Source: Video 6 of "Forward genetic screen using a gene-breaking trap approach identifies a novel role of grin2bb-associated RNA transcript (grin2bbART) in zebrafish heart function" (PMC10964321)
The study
The authors insert gene-breaking transposons into the zebrafish genome, screen the resulting lines for heart phenotypes, and examine heart structure and function in one insertional line, called bh, against its siblings.

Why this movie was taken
It appears to be part of the basic description of the living embryonic heart in this line. If it is SM3, the embryo is a homozygous bh mutant at 3 days post fertilization; the genotype and age are not printed in the frames. The orange-red signal is probably RFP driven by the heart-specific myl7 promoter, which marks the cardiac chambers. Single panel. Printed labels are A (atrium), V (ventricle), IN and OUT (presumably the inflow and outflow sides). No clock or scale bar is visible in the frames supplied, and the frame interval is not stated. Many frames in the file are duplicates.

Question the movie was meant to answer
What do the heart chambers look like, and how do they move over time, in this embryo?

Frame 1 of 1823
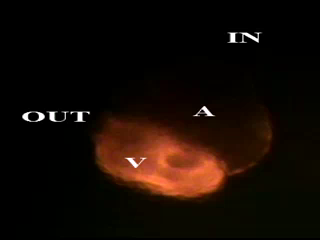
The embryonic zebrafish heart is a two-chambered pump in series: blood enters the atrium from the sinus venosus, passes through the atrioventricular canal into the ventricle, and leaves by the outflow tract. In zebrafish generally, pacemaker cells at the inflow end start each beat; the impulse spreads across the atrium, slows at the canal, then sweeps the ventricle, so the atrium empties before the ventricle contracts. Cardiomyocytes shorten as calcium drives actin-myosin sliding. The movie tests whether chamber shape and this alternating rhythm hold in an embryo that may be a bh mutant.

The reporter, probably myl7-driven RFP, marks cardiomyocytes rather than blood. The ventricle carries a strong signal, consistent with a thicker or more compact wall, while the atrium shows only a faint, thin curved edge meeting the ventricle at a sharp notch, likely the atrioventricular junction. Stronger expression or better focus in the ventricle could also contribute. Within the ventricle near that junction, myocardium rings a dimmer hollow, probably lumen or the canal seen partly end-on. The atrium's broad, rounded wall suggests it is filled and relaxed, but one frame cannot fix the phase of the beat or show whether the shape is abnormal.

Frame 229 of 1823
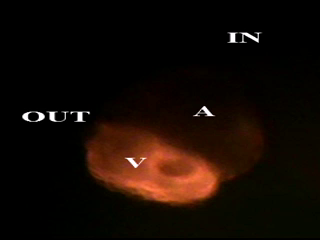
The heart beats steadily here, completing five cycles 44 to 48 movie frames apart, each in the same order. The atrium contracts first: its thin wall draws in from a broad arc to a small sac against the ventricle, while the ventricular folds smooth out and dim spaces, probably blood-filled lumen, open inside. Within a few frames the atrium is almost full again. The ventricle meanwhile shortens by roughly a tenth and refolds, as expected if cardiomyocyte shortening ejects blood, which is unlabelled. It then regains its length while the atrium stays full, and both chambers rest for nearly half the cycle. The even spacing and constant order fit a single pacemaker with a delay between the chambers; without a frame interval the true rate is unknown.

The ringed hollow near the junction changes with every beat: a broad oval at rest, a gap between two bright lips at the atrial squeeze, a slit as the ventricle shortens, then an oval again. If it is the atrioventricular canal, cardiomyocytes shortening around it could narrow it; tilting of the heart could do the same.

By the current frame the atrial wall has blurred and the ventricular folds have softened, as happened just before earlier squeezes, so the next atrial contraction is probably starting.

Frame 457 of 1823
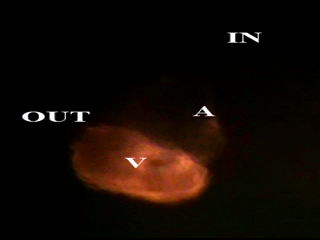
The atrium contracts six times here, the last still under way, and each squeeze loads the ventricle before the ventricle contracts in turn. The contraction that was starting runs to a deep squeeze, and four more follow at nearly even spacing of 44 to 48 movie frames, so the pacemaker is regular. At each one the atrial wall draws in to a small sac, then springs back to a full arc within a few frames while the ventricle shortens by roughly a tenth and folds. Flow itself is unlabelled.

The ventricle has already regained its resting length before each squeeze, probably through elastic recoil with some passive filling. The squeeze then broadens and smooths it and opens its dim lumen, but hardly lengthens it. By the current frame a sixth squeeze is partway through: the atrial wall is blurred and drawn in, the ventricular surface is smooth and its interior dim.

The ringed hollow shrinks to a small spot during this squeeze, so its narrowing accompanies atrial as well as ventricular contraction; changing canal shape or tilt both fit. Both chambers also drift together toward the outflow side between matching phases of the beat, probably through embryo or stage movement.

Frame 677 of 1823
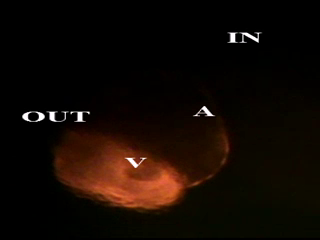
The heart keeps its regular reciprocal exchange: the atrial squeeze already under way ends, then four more follow 44 to 48 movie frames apart. After each, the thin atrial wall springs back to a rounded arc while the ventricle shortens, and its surface crinkles as expected when cardiomyocytes shorten and the wall folds. The ventricle then recoils to its resting length and waits. At each atrial squeeze it smooths, and a broad dim area, probably filled lumen, opens near its atrial end. By the current frame the heart is back in its pause, with a full atrium and a folded ventricle.

The ventricle also moves toward the atrium during each atrial contraction and back as the atrium fills. Probably the shared junction is pulled by the shrinking atrium, so this part of the heart's movement belongs to pumping, while the slow drift between beats does not.

The ringed hollow is wide during the pause and narrow when the lumen is most open, making ventricular lumen unlikely and the atrioventricular canal more plausible.

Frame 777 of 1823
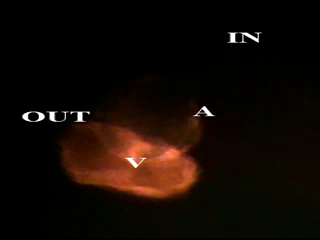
The atrium contracts three times here, and the ventricle ends the interval near full diastole, loaded by the third squeeze. The first two are each followed by a refilled atrium and a shortened, crinkled ventricle, which then recoils and rests. The spacing stays at 44 to 48 movie frames. By the current frame the atrium has drawn in deeply again, and the ventricle shows a thin, taut rim around a broad dim interior. Its length has hardly grown over the resting state, so filling probably shows as broadening, wall thinning and an opening lumen as relaxed cardiomyocytes are stretched.

Two brighter lips of myocardium now flank a small gap against the shrunken atrium, probably the atrioventricular canal in side view. The hollow is also narrow while the ventricle is shortening and the atrium already full, so a narrow hollow does not by itself mean a stretched ventricle. Canal contraction, tilt or focus could each contribute. Ejection cannot be measured, because blood is unlabelled.

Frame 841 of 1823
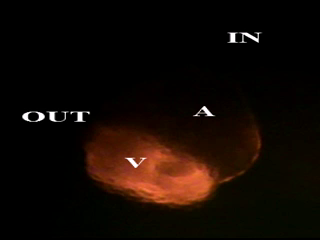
The ventricle ejects, recoils and is loaded once more by the atrium in this interval. As the atrium refills, the ventricle loses roughly a tenth of its length, its wall crinkles and its dim interior closes, as expected if cardiomyocyte shortening has ejected blood; outflow itself is unlabelled. It then regains its resting length well before the atrium contracts again, while the atrium is still full, so elastic recoil, perhaps with passive filling, restores part of its size. The next squeeze comes 40 movie frames after the last: the atrium becomes a small sac and the ventricle smooths and opens its lumen. The same ejection and recoil follow. By the current frame the heart is back in its pause, a state that fills much of each cycle.

The ringed hollow turns from broad oval to a notch between two lips during that squeeze, then reopens. If it is the canal's myocardial ring, its width need not report valve opening, because endocardial cushions carry no label. Between matching phases, both chambers drift together toward the inflow side, so this slower displacement is whole-heart, embryo or stage movement.

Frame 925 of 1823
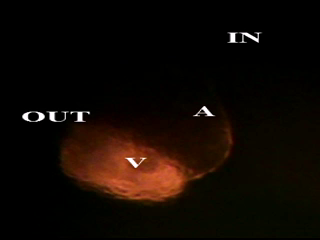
The atrium contracts twice here, 44 movie frames apart, and each time the ventricle fills, ejects and returns to its resting shape beside a full atrium. In both squeezes the thin atrial wall loses its smooth arc and draws in toward the junction while the far end of the ventricle barely moves, so this is atrial shortening rather than whole-heart shift. The ventricular surface smooths and a dim area opens near its atrial end, probably lumen widening as blood enters. A few frames later the ventricle is roughly a tenth shorter and folded, with the atrium refilled.

The canal-like hollow becomes a gap between two lips during each squeeze and reopens afterward, but ends less distinct, probably from tilt or focus. By the current frame, with the ventricle still recoiling after its second contraction, both chambers have shifted together toward the outflow side, reversing the earlier drift. This favours embryo or stage movement over pumping.

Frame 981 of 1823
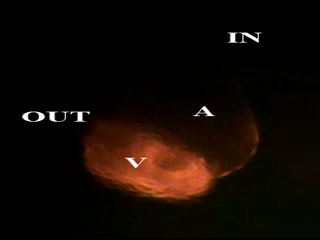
The heart completes another transfer: the atrium squeezes once, then refills while the ventricle contracts and recoils. Before this both chambers hold the full-atrium, crinkled-ventricle state. Then the thin atrial wall blurs and draws in close to the junction, while the ventricle broadens with little gain in length, its surface smooths and a broad rounded hollow, probably blood-filled lumen, opens inside a thin rim. Soon afterward the lumen has closed, the ventricle is shorter and its wall is folded again, as expected after cardiomyocyte shortening and ejection, although ejected blood carries no label. It then regains its resting length while the atrium stays full.

The canal-like ring is still an oblique slit once the atrium has refilled and the ventricle is small, then reopens to a wide oval as the ventricle recoils. Its myocardium may relax later than the atrium, but tilt is as plausible because both chambers are drifting toward the inflow side.

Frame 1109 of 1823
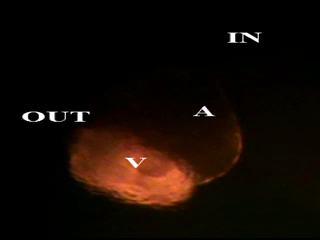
The atrium delivers three separate squeezes, 44 to 48 movie frames apart, each followed by refilling and a shortened ventricle, so the two chambers repeat nearly the same stroke. The repeated pattern favours consistent contractions over a mix of strong and weak beats. As the atrium shrinks, its normally faint wall shows as a more visible small sac beside the ventricle, probably because shortened cardiomyocytes thicken the wall and pack more reporter into the light path; better focus could add to this.

At each squeeze the ventricle smooths, and a broad dim lumen opens deep to the narrowed, lipped hollow. Seeing both spaces at once strengthens the case that the hollow is the atrioventricular canal. The hollow is still narrow in the first views after each squeeze, when the atrium has refilled and the ventricle is contracting, and becomes a broad oval only as the ventricle recoils. This again fits canal myocardium relaxing later than the atrium, or tilt.

The heart ends in the full-atrium, crinkled-ventricle state, recoiling from its third contraction, and both chambers shift together toward the outflow side, again probably whole-embryo or stage movement.

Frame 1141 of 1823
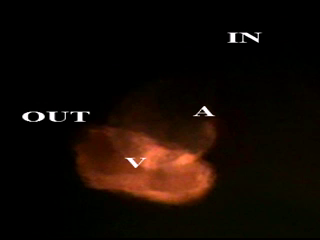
The atrium completes one squeeze and fills the ventricle, and here the squeeze is caught both early and deep. Beforehand both chambers hold the full-atrium, crinkled-ventricle shape for about half a cycle while drifting slightly toward the inflow side, so the pause is a real phase of the beat. The atrial wall then blurs and starts to draw in as the ventricular folds smooth out, with little lengthening; the hollow's rim stays clear, so defocus alone is unlikely. By the current frame the atrium is a small sac, and dim spaces, probably blood-filled lumen, open at both the atrial and outflow ends of a broader ventricle.

The first blood probably takes up slack before stretching the wall. I tied the crinkling to active shortening, but during this pause it may equally mark relaxed, underfilled myocardium.

The canal-like hollow stays oval as the squeeze begins and becomes two lips only later, so this change probably follows junction displacement rather than starting inflow.

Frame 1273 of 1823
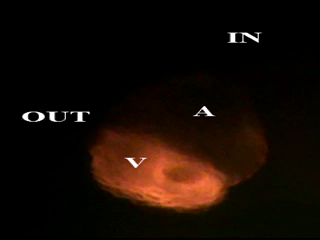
The atrium and ventricle keep exchanging volume in a consistent order: the atrium refills after the squeeze that began this interval, then squeezes and refills twice more. At each squeeze the thin atrial wall draws toward the junction while the ventricle smooths, broadens and opens a dim interior, probably blood-filled lumen. Each refilled atrium then accompanies a shorter, folded ventricle, which recoils before the next squeeze. The squeezes come 44 movie frames apart with no beats between them, a steady rhythm whose true rate stays unknown without a frame interval.

The heart ends in a transitional phase. The atrium is nearly full but its wall has blurred, and the ventricular folds are softer. This comes 44 frames after the last squeeze, so the atrium is probably just starting to contract. The canal-like hollow is broad and round here, supporting the view that it becomes two lips only deeper into a squeeze.

Both chambers also drift together toward the inflow side, probably through embryo or stage movement.

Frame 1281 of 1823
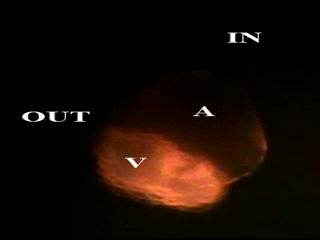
The heart goes through most of a single beat, sampled closely enough to order its phases. The blurred atrial wall was indeed the start of a contraction: the atrium shrinks to a small sac while the ventricle smooths, broadens and opens a dim lumen. The atrium then regains nearly its full outline with a crisp wall. Meanwhile the ventricle becomes the shortest of this interval, its outflow end draws inward, its outer wall turns streaky and folded and its lumen is closing, as expected partway through ventricular systole, although ejected blood is unlabelled. The atrium therefore refills while the ventricle is still contracting.

The canal-like hollow stays a slit between two lips after the junction has moved back. This weakens my claim that the lips simply follow junction displacement, and favours canal cardiomyocytes contracting after the atrium and relaxing late. A narrowed canal during ventricular contraction would help limit backflow, but tilt remains possible and the valve itself is not visible.

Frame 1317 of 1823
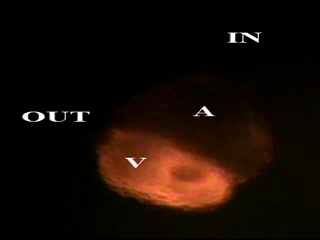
The heart passes from late ventricular systole through a quiet filling pause to the start of the next atrial contraction. The ventricle is still shortening at first: its atrial end retracts toward the outflow side until it is roughly a tenth shorter than at rest. It then recovers almost all of its resting length while the atrium is still full and rounded, probably through elastic recoil as cardiomyocytes relax, perhaps with some passive filling. After that both chambers hold nearly steady, with the ventricular wall still folded. By the current frame the thin atrial wall has blurred and the ventricular folds have softened, the signature that earlier preceded a deep squeeze.

The canal-like hollow is a slit when the ventricle is shortest, is already a small oval as recoil starts, then widens to a broad oval that lasts through the pause. If this is canal myocardium, it probably stays contracted through most of ejection, where its narrowing could help the unlabelled valve cushions limit backflow. Tilt during recoil could also contribute.

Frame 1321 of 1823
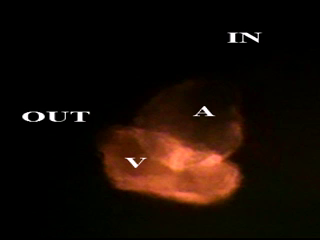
The atrium completes the contraction whose start I inferred from its blurred wall, loading the ventricle quickly compared with the preceding pause: it goes from nearly full to nearly empty within about 4 movie frames of a 44-frame cycle. The side of the atrium away from the outflow draws in markedly, and by the current frame its thin wall shows more clearly as a small sac, probably because shortened cardiomyocytes concentrate the reporter.

The ventricle hardly changes in length, yet it broadens, its folds disappear and dim spaces, probably blood-filled lumen, open toward the outflow end and beneath the junction. This again fits incoming blood taking up slack in relaxed myocardium before stretching it much.

The canal-like hollow becomes two bright lips as the junction is pulled toward the atrium. Here the two changes coincide, so displacement or tilt can explain the lips during atrial contraction, while canal contraction could still hold them narrow afterward. Ventricular ejection has not yet begun visibly.

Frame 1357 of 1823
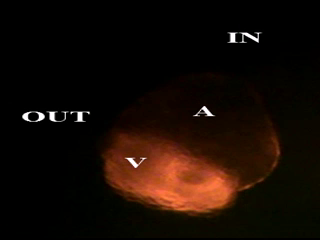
The heart completes the other half of the same beat: the ventricle contracts as the atrium refills, then recoils into a longer pause. The exchange takes less than 10 movie frames. The ventricle loses roughly a tenth of its length, its smooth rim folds and its lumen closes, as expected if cardiomyocyte shortening ejects blood, which is unlabelled. Meanwhile the junction swings away from the inflow side and the atrium regains a broad, crisp arc. Ventricular shortening may help draw the atrium open, alongside atrial relaxation and venous inflow.

The ventricle then regains nearly all its resting length in steps while the atrium stays full, again favouring elastic recoil with perhaps some passive filling. Its persistent folds suggest it remains slack until the next atrial squeeze.

The canal-like hollow is a slit when the ventricle is shortest, then opens to an oval during early recoil, repeating the previous beat's order. Tilt remains possible.

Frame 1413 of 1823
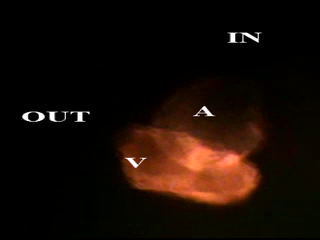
The heart completes one beat, rests and begins the next, in the same regular cycle. The atrium starts to contract, its thin wall blurring and drawing in while the ventricle's folds soften. It then empties to a small sac, the ventricle smooths and its lumen opens, and within about 8 movie frames the atrium is full again and the ventricle about a tenth shorter, heavily folded and without a clear lumen. Filling and ejection together therefore take only a small part of the cycle. The ventricle then regains its earlier length in small steps, probably through recoil and some passive filling, before a second deep atrial squeeze stretches it smooth and opens dim lumen at both ends.

Recent contractions lie 44 to 48 movie frames apart, suggesting a steady pacemaker, though the true rate stays unknown.

The canal-like hollow is widest as atrial contraction starts, a slit when the ventricle is shortest, then an oval during recoil. This third repeat favours a beat-locked change in canal myocardium or its tilt over random focus. Whole-heart drift toward the inflow side continues through the pause, independent of pumping.

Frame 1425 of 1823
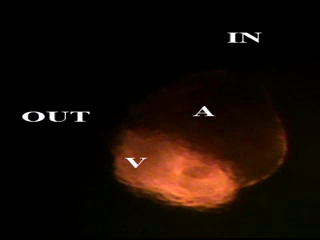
The ventricle ejects in this interval, caught partway through its contraction, while the atrium relaxes and refills. In the first step the atrium springs from a small sac to a broad, crisp arc, yet the ventricle has done only about half of its shortening and still holds dim lumen. Its wall is already folded, so folding here marks active shortening. The atrial end then retracts toward the outflow side until the ventricle is roughly a tenth shorter than at rest and its lumen nearly closed. By the current frame it is just beginning to recoil.

With the atrium almost full this early, relaxation and venous inflow probably drive most of its refilling. This weakens my idea that ventricular shortening draws it open. Backflow cannot be excluded, as blood is unlabelled.

The canal-like hollow is a slit through ejection and a small oval by the current frame, as recoil starts. The order matches the last beats, whether the cause is canal relaxation or tilt.

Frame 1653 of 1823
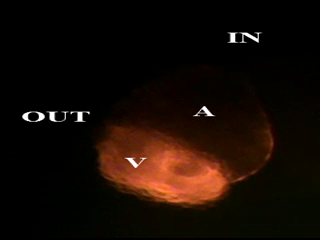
The heart goes through five complete beats here, 40 to 44 movie frames apart, with no pause longer than the usual rest. In each, the atrial wall blurs and draws in to a small sac while the ventricle smooths, broadens and opens dim lumen; the atrium then refills as the ventricle shortens by roughly a tenth and folds. The ventricle recoils to its resting length before the next squeeze. The repeated, nearly identical strokes fit a steady pacemaker with reliable one-to-one conduction from atrium to ventricle.

The heart ends in the filling pause, with the atrium full and the ventricle folded. The canal-like hollow is narrow as the ventricle shortens and an oval during recoil and rest, the same order as before. Both chambers shift together toward the outflow side early on, then largely hold, probably through embryo or stage movement.

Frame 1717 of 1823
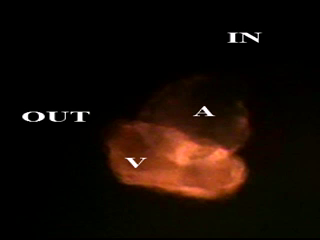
The heart completes one full beat and reaches the next atrial squeeze, with the two squeezes about 44 movie frames apart. That matches the preceding cycles and again fits a steady pacemaker; the true rate stays unknown.

Both chambers first rest, atrium full and ventricle folded. The thin atrial wall then blurs and draws in partway, yet the ventricle is already smooth with a clear dim lumen, so the first blood probably takes up most of the slack. Soon afterward the atrium is full again and the ventricle roughly a tenth shorter, as expected after ejection. It recoils and holds its resting length until the atrium, now a small sac, broadens it and opens its lumen again.

The canal-like hollow is narrow when the ventricle is shortest and widens during recoil, through canal relaxation or tilt. A small shift of both chambers toward the inflow side during the pause is probably embryo or stage movement.

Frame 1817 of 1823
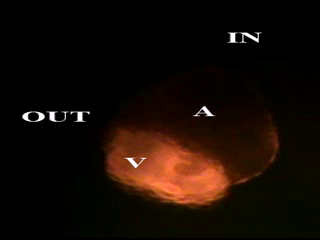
The heart fires two more complete beats here, 44 movie frames apart. After the opening squeeze, the atrium refills and the ventricle shortens by roughly a tenth, then recoils and rests. The atrium then contracts to a small sac, the ventricle smooths and opens its dim lumen, and the ventricle shortens again as the atrium refills. The whole sequence repeats once more, and by the current frame the ventricle is again near its shortest beside a full atrium.

The spacing matches the earlier 40 to 48-frame cycles, so the rhythm stays regular and every visible atrial squeeze is followed by a ventricular contraction. The canal-like hollow narrows to a slit as the ventricle shortens, widens to an oval during recoil, and is smaller again by the current frame. That favours a beat-locked change in canal myocardium or its tilt. The accompanying drift toward the outflow side is probably embryo or stage movement. Ejection efficiency, true rate and any mutant defect remain undetermined.

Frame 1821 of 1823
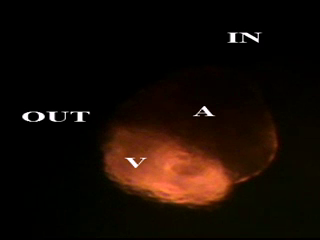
The ventricle begins to relax after the contraction caught in the last view, recoiling by a few percent in length. Both of its ends move outward, the outflow end away from the atrium and the atrial end toward it, so this is a real lengthening and not whole-heart drift. The atrium stays full with a crisp wall, and the ventricular folds persist without a broad lumen opening. An atrial squeeze is therefore not driving the change; elastic recoil of relaxing myocardium probably is, perhaps with a little passive filling that unlabelled blood cannot show.

The canal-like hollow, already an oval, widens as the ventricle lengthens, repeating the order seen in earlier beats. Canal myocardium relaxing, or tilt during recoil, would explain it equally well. The movie ends in early diastole, with the heart still beating and its two chambers alternating, but without a sibling comparison it cannot show a mutant defect.

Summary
The embryonic heart works as two chambers in series: the atrium contracts and loads the ventricle, then the ventricle contracts as the atrium refills. The probable myl7 reporter marks myocardium, so blood flow is inferred. The movie shows about 41 beats, evenly spaced at roughly 45 movie frames from start to end, and every clear atrial squeeze is followed by ventricular shortening. For nearly half of each cycle the heart rests, with the atrium full and rounded and the ventricle folded (frames 1, 841, 1313). The atrial wall then blurs and draws in (1273, 1317). About 4 frames later the atrium is a small sac and the ventricle smooth and broader, though hardly longer, with open dim lumen (1277, 1321, 1413). The atrium is nearly full again while the ventricle is still shortening (1281, 1417). About 8 frames after the squeeze the ventricle is roughly a tenth shorter than at rest (1285, 1421). It recoils to its resting length within the next 12 or so frames and waits. No skipped beat or arrest is visible. The whole heart also drifts, probably from embryo or stage movement. The movie ends in early ventricular diastole (1821).

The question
The movie answers the question well for form and movement. A large, thin-walled, faintly labelled atrium meets a strongly labelled, oblong ventricle at a sharp notch (1, 841, 1821). The atrium draws in deeply as the ventricle smooths and opens its lumen (101, 1413), then the ventricle shortens and folds as the atrium refills (1281 to 1285, 1417 to 1421). Frames 1273 to 1357 show this order best. The movie does not give a true heart rate, ejection fraction, flow direction or valve action, because there is no time scale and blood is unlabelled. Genotype and age are not printed, so this movie alone cannot show whether anything is abnormal.

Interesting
First, a companion file (Video5) with the same labels and number of frames, probably a sibling although its genotype is not printed, shows a much smaller, clearly labelled atrium beside the ventricle. Here the full atrium is at least as large as the ventricle and very faint. This fits a dilated, thin-walled atrium, but view, focus and illumination differ between the files. My confidence is moderate. Phase-matched atrial volumes, cell counts and wall thickness in genotyped siblings would test it.

Second, that companion heart beats about once every 15 file frames, against about 45 here. If both files play at the same frame rate, this heart beats roughly three times more slowly, which could be a pacemaker or conduction effect, or a difference in temperature, anaesthesia or recording. My confidence that it is biological is low. Timed recordings of siblings under the same conditions, with calcium imaging, would settle it.

Third, the ventricle regains its length by recoil while the atrium is still full, but smooths and broadens only when the atrium squeezes (1285 to 1317, then 1321). Recoil and atrial contraction therefore both seem to contribute to filling. In adult zebrafish most filling comes from atrial contraction [PMC5278526]; projected outlines cannot give the shares here. High-speed imaging of labelled red cells would measure them.

Fourth, the hollow near the junction changes with the beat: two lips at the atrial squeeze, a slit during ejection, and an oval from early recoil through the pause (1321 to 1345, 1417 to 1433). It may be atrioventricular canal myocardium contracting after the atrium and relaxing late, in keeping with the slow conduction known in the zebrafish canal [PMC8371477], but tilt could produce the same view. My confidence is low to moderate. Light-sheet volumes with an endocardial label and calcium imaging would separate these.

